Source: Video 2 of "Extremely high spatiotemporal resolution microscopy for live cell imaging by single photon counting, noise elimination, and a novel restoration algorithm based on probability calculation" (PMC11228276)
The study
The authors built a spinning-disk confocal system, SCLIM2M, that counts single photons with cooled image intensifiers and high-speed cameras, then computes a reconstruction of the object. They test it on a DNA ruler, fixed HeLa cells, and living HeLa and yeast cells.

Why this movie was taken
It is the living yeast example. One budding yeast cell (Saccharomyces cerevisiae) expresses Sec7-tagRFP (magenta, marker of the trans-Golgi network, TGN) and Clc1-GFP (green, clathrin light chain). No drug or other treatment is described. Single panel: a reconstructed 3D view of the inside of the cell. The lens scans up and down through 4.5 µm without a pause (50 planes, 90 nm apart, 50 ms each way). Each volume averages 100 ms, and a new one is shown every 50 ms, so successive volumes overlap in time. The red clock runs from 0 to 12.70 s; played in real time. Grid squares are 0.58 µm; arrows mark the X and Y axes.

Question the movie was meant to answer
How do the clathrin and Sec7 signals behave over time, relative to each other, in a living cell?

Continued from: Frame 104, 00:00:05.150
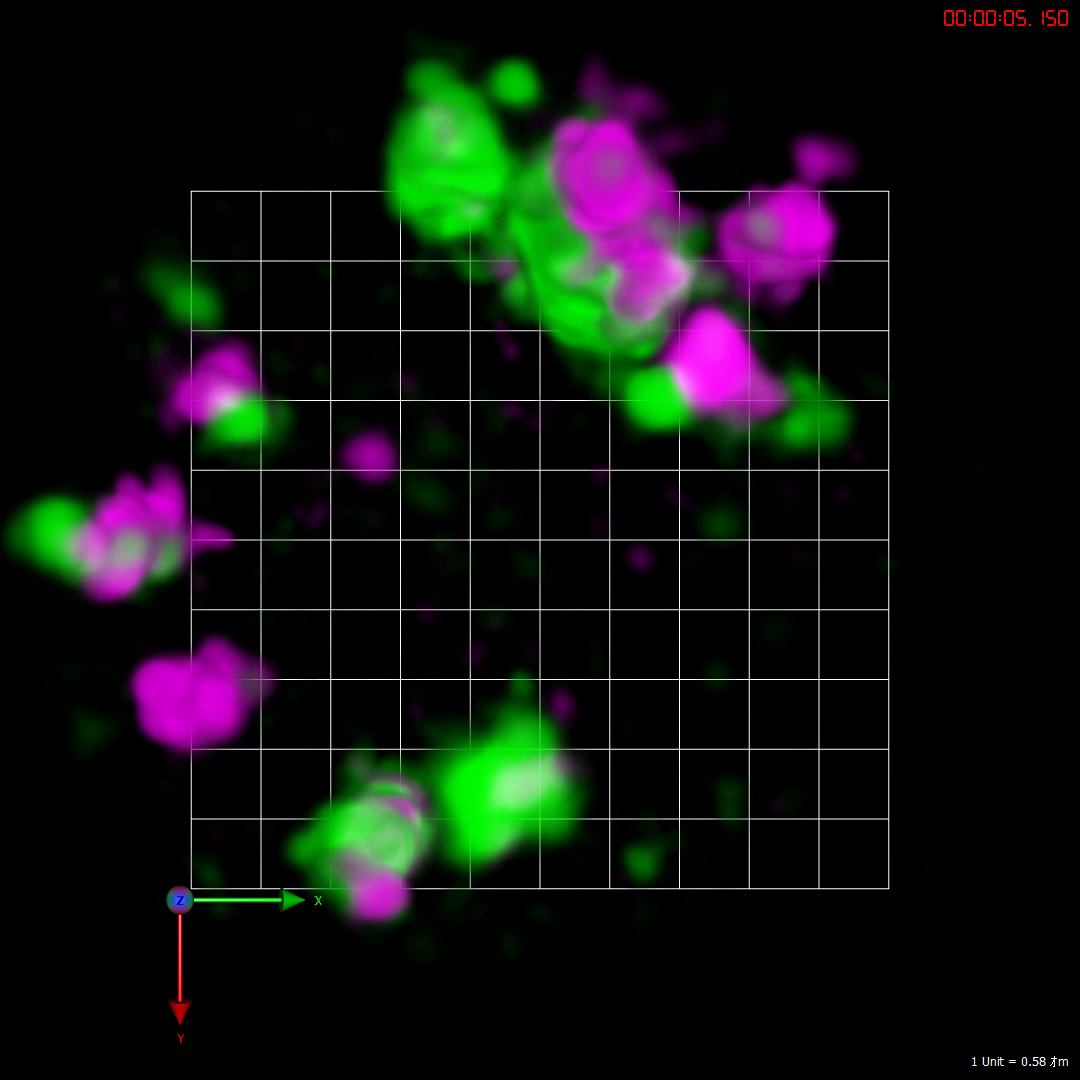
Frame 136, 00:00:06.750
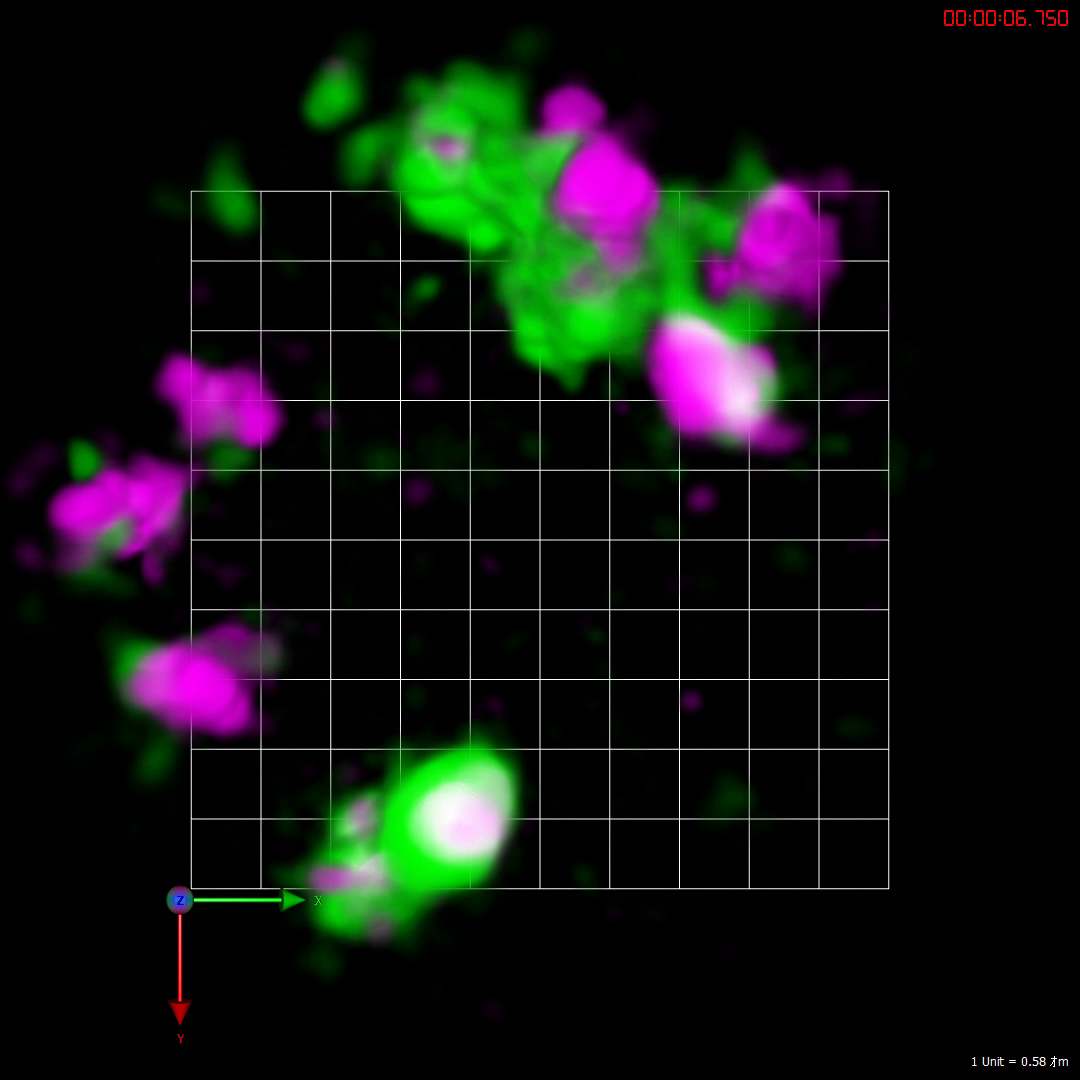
Clathrin now overlaps the inner-end TGN body of the crowded group steadily enough to suggest coat recruitment. The overlap grows in steps, from about a quarter of the visible Sec7 area near 5.0 s to about a third at 5.25–5.75 s and 50–65% from 6.25 s, strongest along one flank. The Sec7 area hardly changes, as expected if clathrin joins before Sec7 leaves. The overlap shifts around the edge, however, so neighbouring clathrin structures or rotation remain possible.

The left-hand bodies behave differently. The upper body's bright clathrin patch is largely gone by 5.40 s and returns only weakly, favouring contact over lasting recruitment. The lower body, which has carried clathrin on and off since the start, shows almost none overlapping its Sec7 from about 6.3 s. Clathrin comes and goes beside the isolated body too.

The brighter wrapped cisterna recovers a strong Sec7 core by 5.40 s and keeps it, further evidence against its earlier apparent Sec7 loss. Its coat presses against its neighbour, whose visible clathrin is patchier by 6.75 s; overlap in depth could contribute, so uncoating or fusion is unproven. In the crowded group, the mixed region's Sec7 patch looks weaker, but earlier dimming reversed.

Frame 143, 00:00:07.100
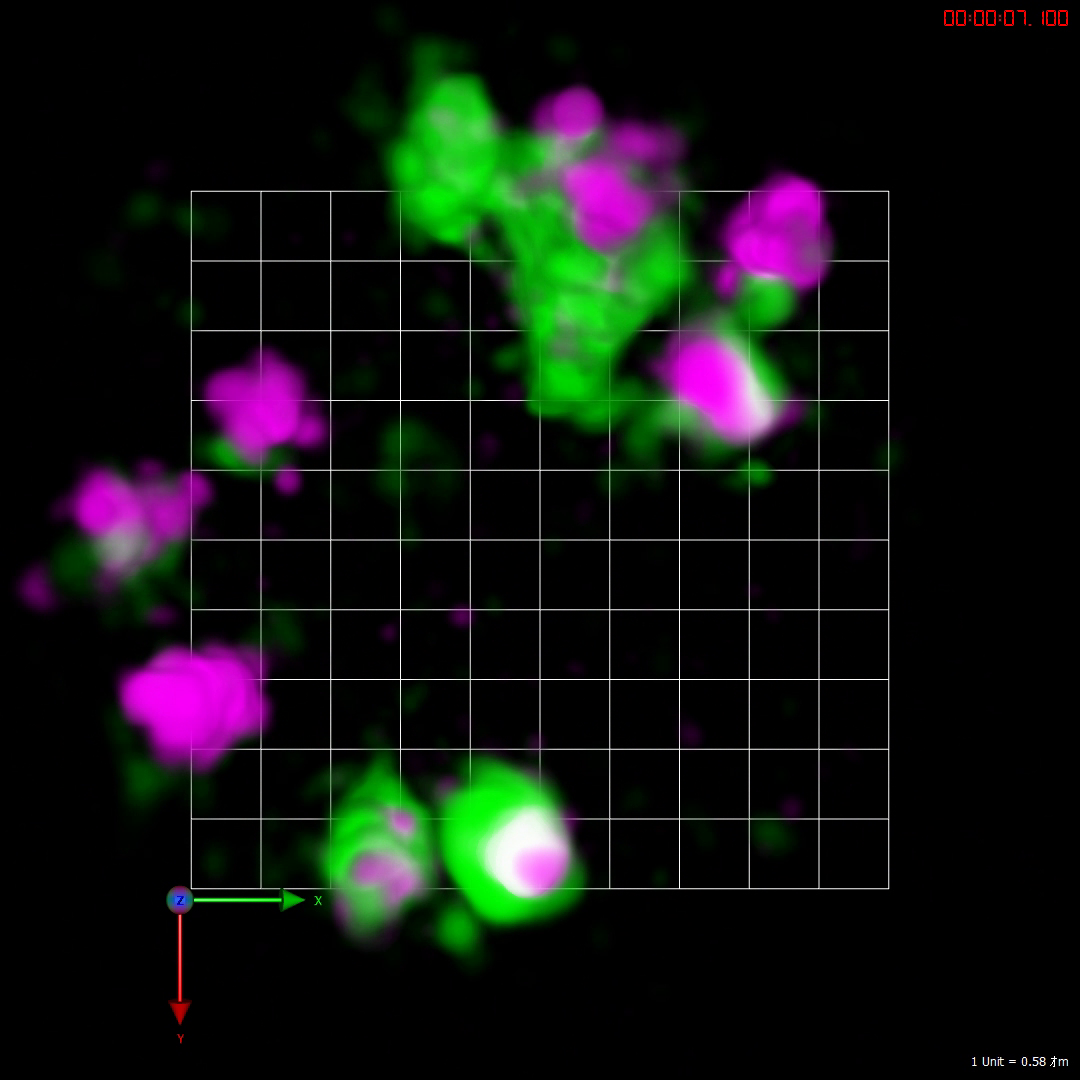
Two wrapped TGN cisternae separate while keeping their clathrin and Sec7, so their long contact was reversible and not fusion. The brighter one moves about 0.5 µm, and by 7.10 s a narrow gap divides them. From 6.85 s its Sec7 leans toward the side facing away from the neighbour, leaving clathrin thickest on the facing side. As at 4.25 s, separate membrane zones or a turning cisterna would explain this. The neighbour again shows a nearly complete coat around Sec7, so its earlier patchiness was probably overlap or noise, not uncoating.

The inner-end body of the crowded group keeps its clathrin, which strengthens the case for recruitment. The overlap moves from the upper edge at 6.85 s to the outer flank by 7.05 s, suggesting rotation or an uneven coat, though a neighbouring clathrin structure is still possible.

The isolated Sec7-rich body does the opposite: clathrin patches touch it until about 6.90 s, then largely vanish, leaving bright Sec7. This again looks like brief contact.

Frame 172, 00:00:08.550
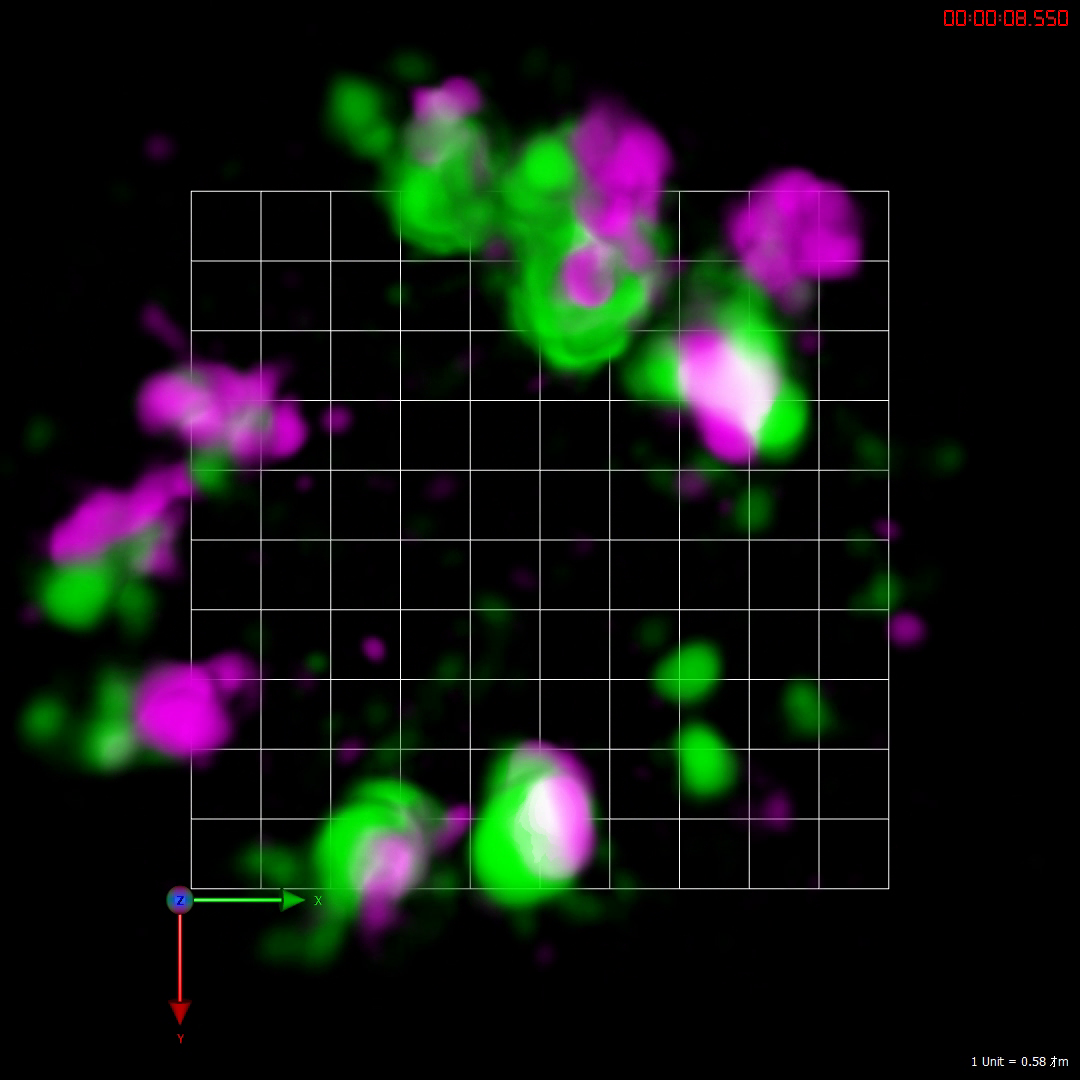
The TGN body at the inner end of the crowded group is holding on to clathrin, as expected during coat recruitment. Clathrin overlaps or borders its Sec7 throughout, shifting from one side to another, and by 8.55 s it lies on several sides of a still strong Sec7 core. Overlap lasting more than 2 s makes brief contact less likely, though adjoining clathrin structures could contribute. The neighbouring Sec7-rich body at the edge of the group stays nearly clathrin-free, so the two are probably at different maturation stages. On the Sec7-rich body in the middle of the group, visible Sec7 dips by about a quarter at 7.5–7.95 s and only partly returns; clathrin covering it, or early release, could explain this.

The lower body of the left-hand pair regains clathrin from about 7.0 s, loses it at 8.05 s and has a patch again by 8.15 s. The isolated body gains a clathrin flank from 8.05 s, too recent to call recruitment.

Clathrin spots without obvious Sec7 appear about 1.5 µm from the brighter wrapped cisterna from 7.90 s, and two are bright by 8.55 s. They could be carriers or endocytic sites; none is seen leaving the cisterna. That cisterna's Sec7 dips at 7.60 s but recovers, so it is not being released. It touches its wrapped neighbour again for most of 7.20–7.80 s.

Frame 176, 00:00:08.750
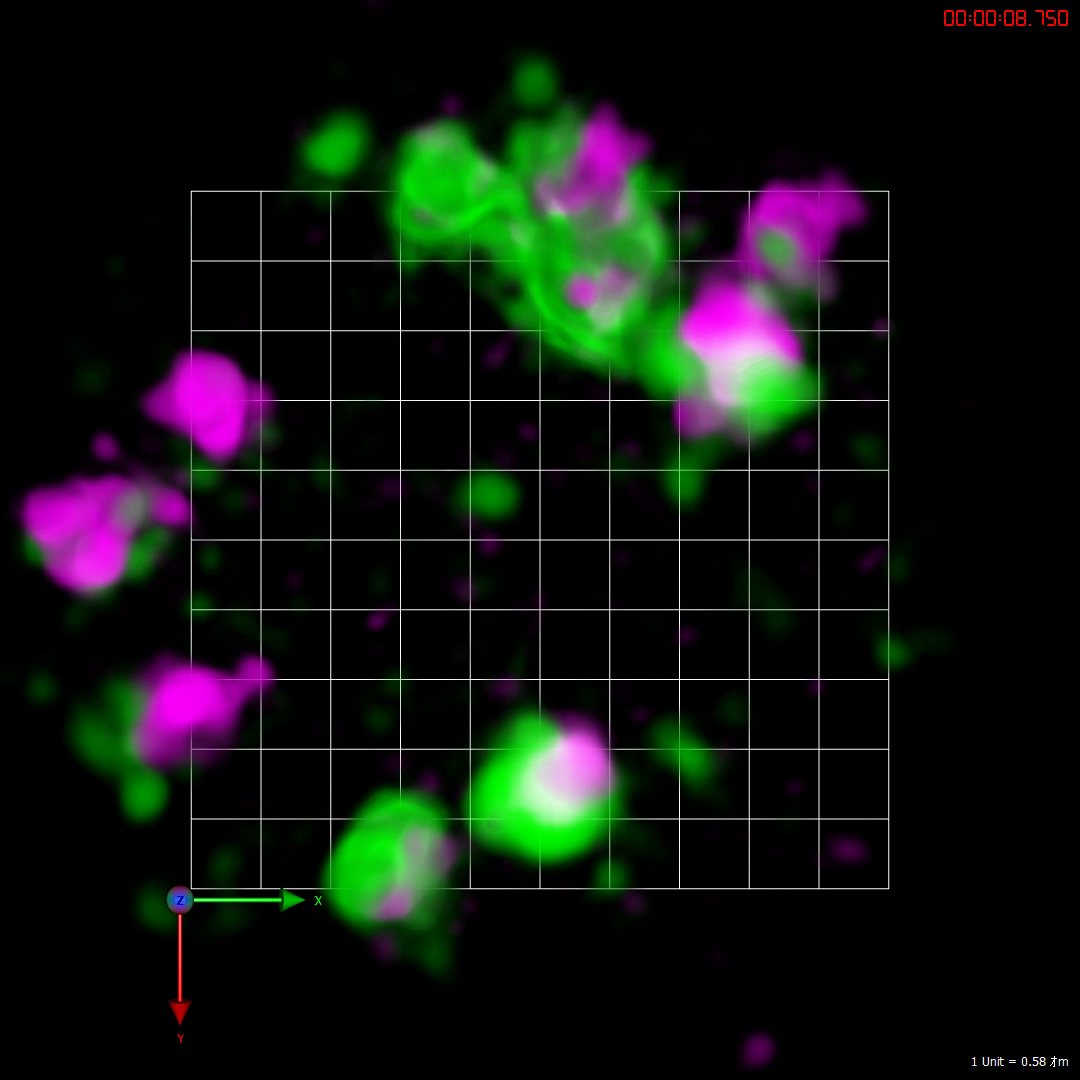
The brighter wrapped TGN cisterna keeps Sec7 and clathrin in partly separate zones. Its Sec7 shifts from one flank at 8.55 s to the end farthest from its wrapped neighbour by 8.65 s and stays there, while clathrin covers the opposite side. A consistent shift over several volumes, with both signals strong, suits a turning cisterna better than Sec7 release.

The two bright clathrin spots nearby dim by 8.60 s and are only a diffuse haze by 8.70 s; one weak spot is visible at 8.75 s. Yeast endocytic coats usually stay in place for many seconds, so mobile carriers leaving the visible depth, or photon noise, are likelier. Uncoating cannot be concluded.

The inner-end body still holds both proteins, now with Sec7 toward one end and clathrin toward the other. Its Sec7-rich neighbour gains a small clathrin patch from 8.70 s, while the upper left-hand body again loses its visible clathrin overlap; both are too brief to mark maturation.

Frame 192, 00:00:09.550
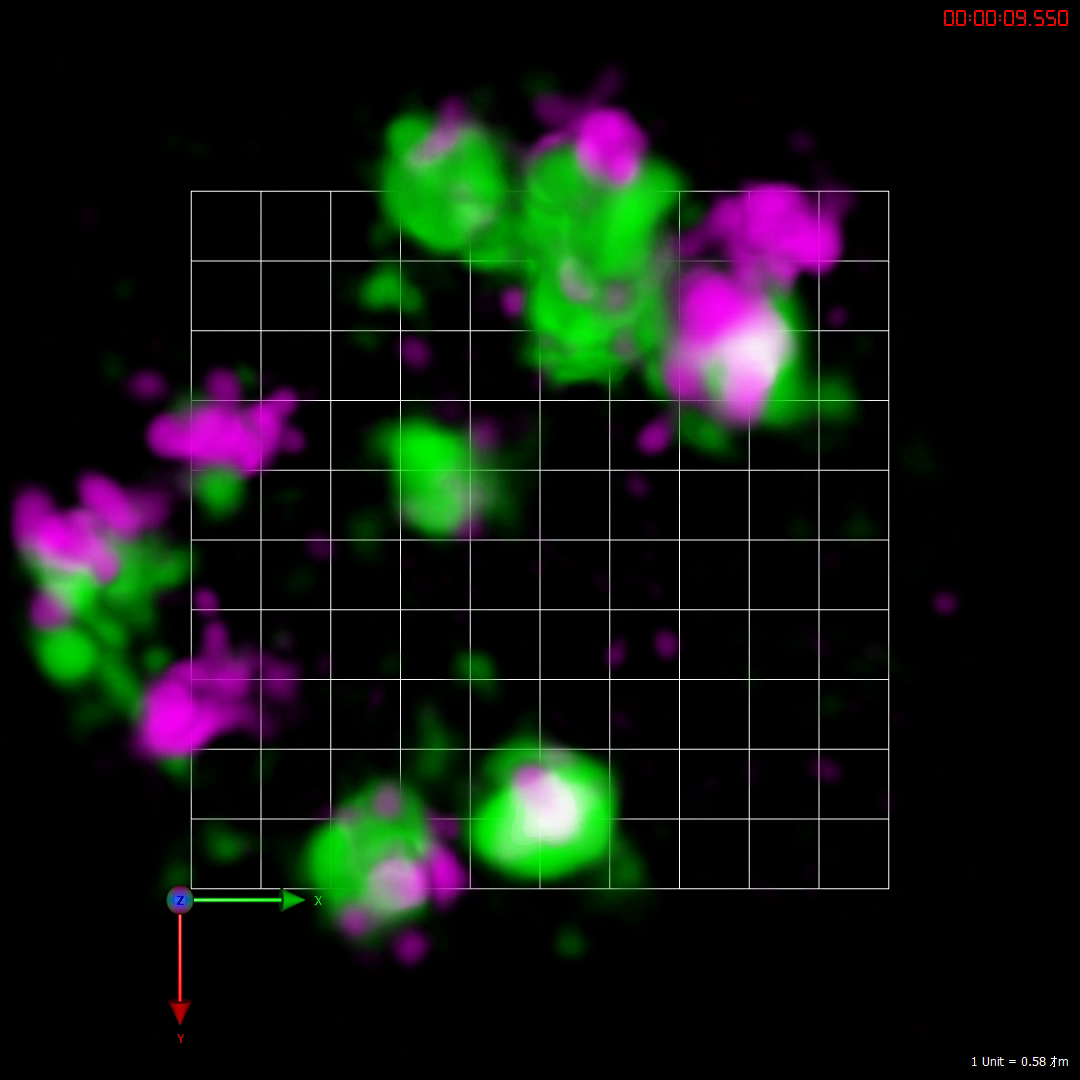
Clathrin returns to the lower body of the left-hand TGN pair, which has carried it on and off since the start. It covers part of the Sec7 from 8.90 s, dominates at 9.15 s, then lies mainly on one side while Sec7 regains strength on the other. By 9.55 s it spreads toward the isolated Sec7-rich body. The overlap is no larger than this body showed around 3–3.5 s, so new coat recruitment cannot be claimed.

The Sec7-rich body in the middle of the crowded group has less visible Sec7, about half its 4–6 s area by 9.5 s, while more clathrin borders it. Sec7 release, masking by clathrin and bleaching are all possible.

A clathrin-rich structure also emerges in the Sec7-poor interior: visible by 8.95 s, curved at 9.00 s, broken into spots at 9.30 s, then almost 1 µm across with faint Sec7. It could be a late TGN compartment moving into view; such flicker makes rapid coat assembly unlikely.

The brighter wrapped cisterna extends clathrin at 9.15 s, and a separate spot lies about 1.2 µm from its centre at 9.30 s. This resembles carrier release, but the spot is nearer and apparently reconnected at 9.40 s, so reversible contact is equally possible. Its Sec7 dips, then recovers again.

The inner-end body retains both proteins, strengthening recruitment there.

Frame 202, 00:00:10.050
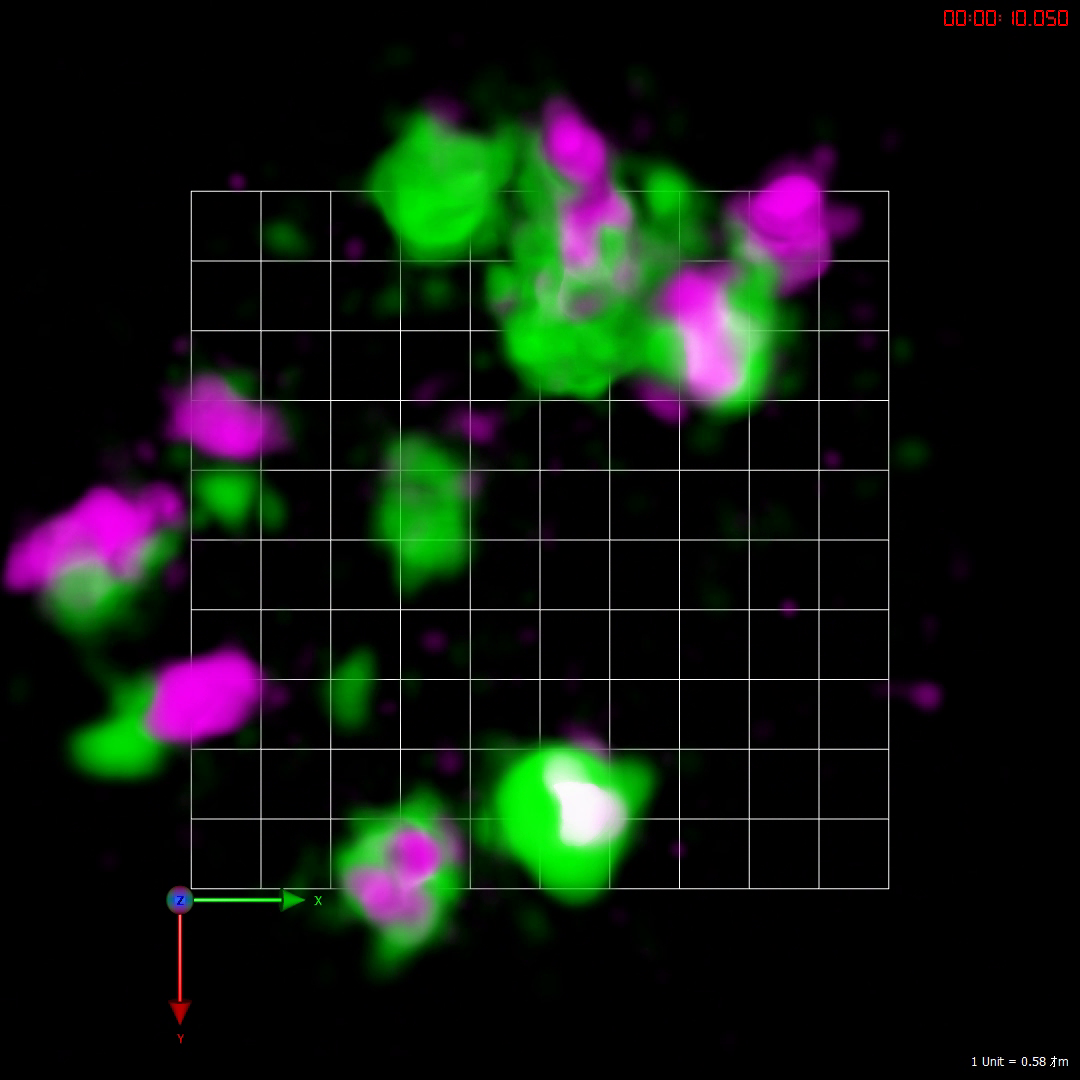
The lower body of the left-hand TGN pair keeps its clathrin for another half second, on one flank with Sec7 on the other, an arrangement it also showed earlier in the movie. This fits a cisterna that already had clathrin better than one just starting recruitment. The clathrin that reached toward the isolated body is gone by 9.65 s. The upper body's clathrin overlap is lost by about 9.85 s.

The isolated Sec7-rich body is bare at 9.65–9.70 s, then small clathrin structures appear around it. By 10.05 s a bright one abuts its side, perhaps a carrier or endosome making contact; its earlier contacts did not last.

The clathrin-rich interior structure persists, swelling to strong clathrin with Sec7 overlap at 9.85–9.95 s, then dimming. Its persistence favours a late TGN compartment over a chance cluster of carriers, though its brightness probably reflects depth and photon noise.

The wrapped cisternae touch again from about 9.80 s and part by 10.05 s, both retaining Sec7, so the renewed contact is again reversible. The middle body of the crowded group still shows only about half its 4–6 s Sec7 area.

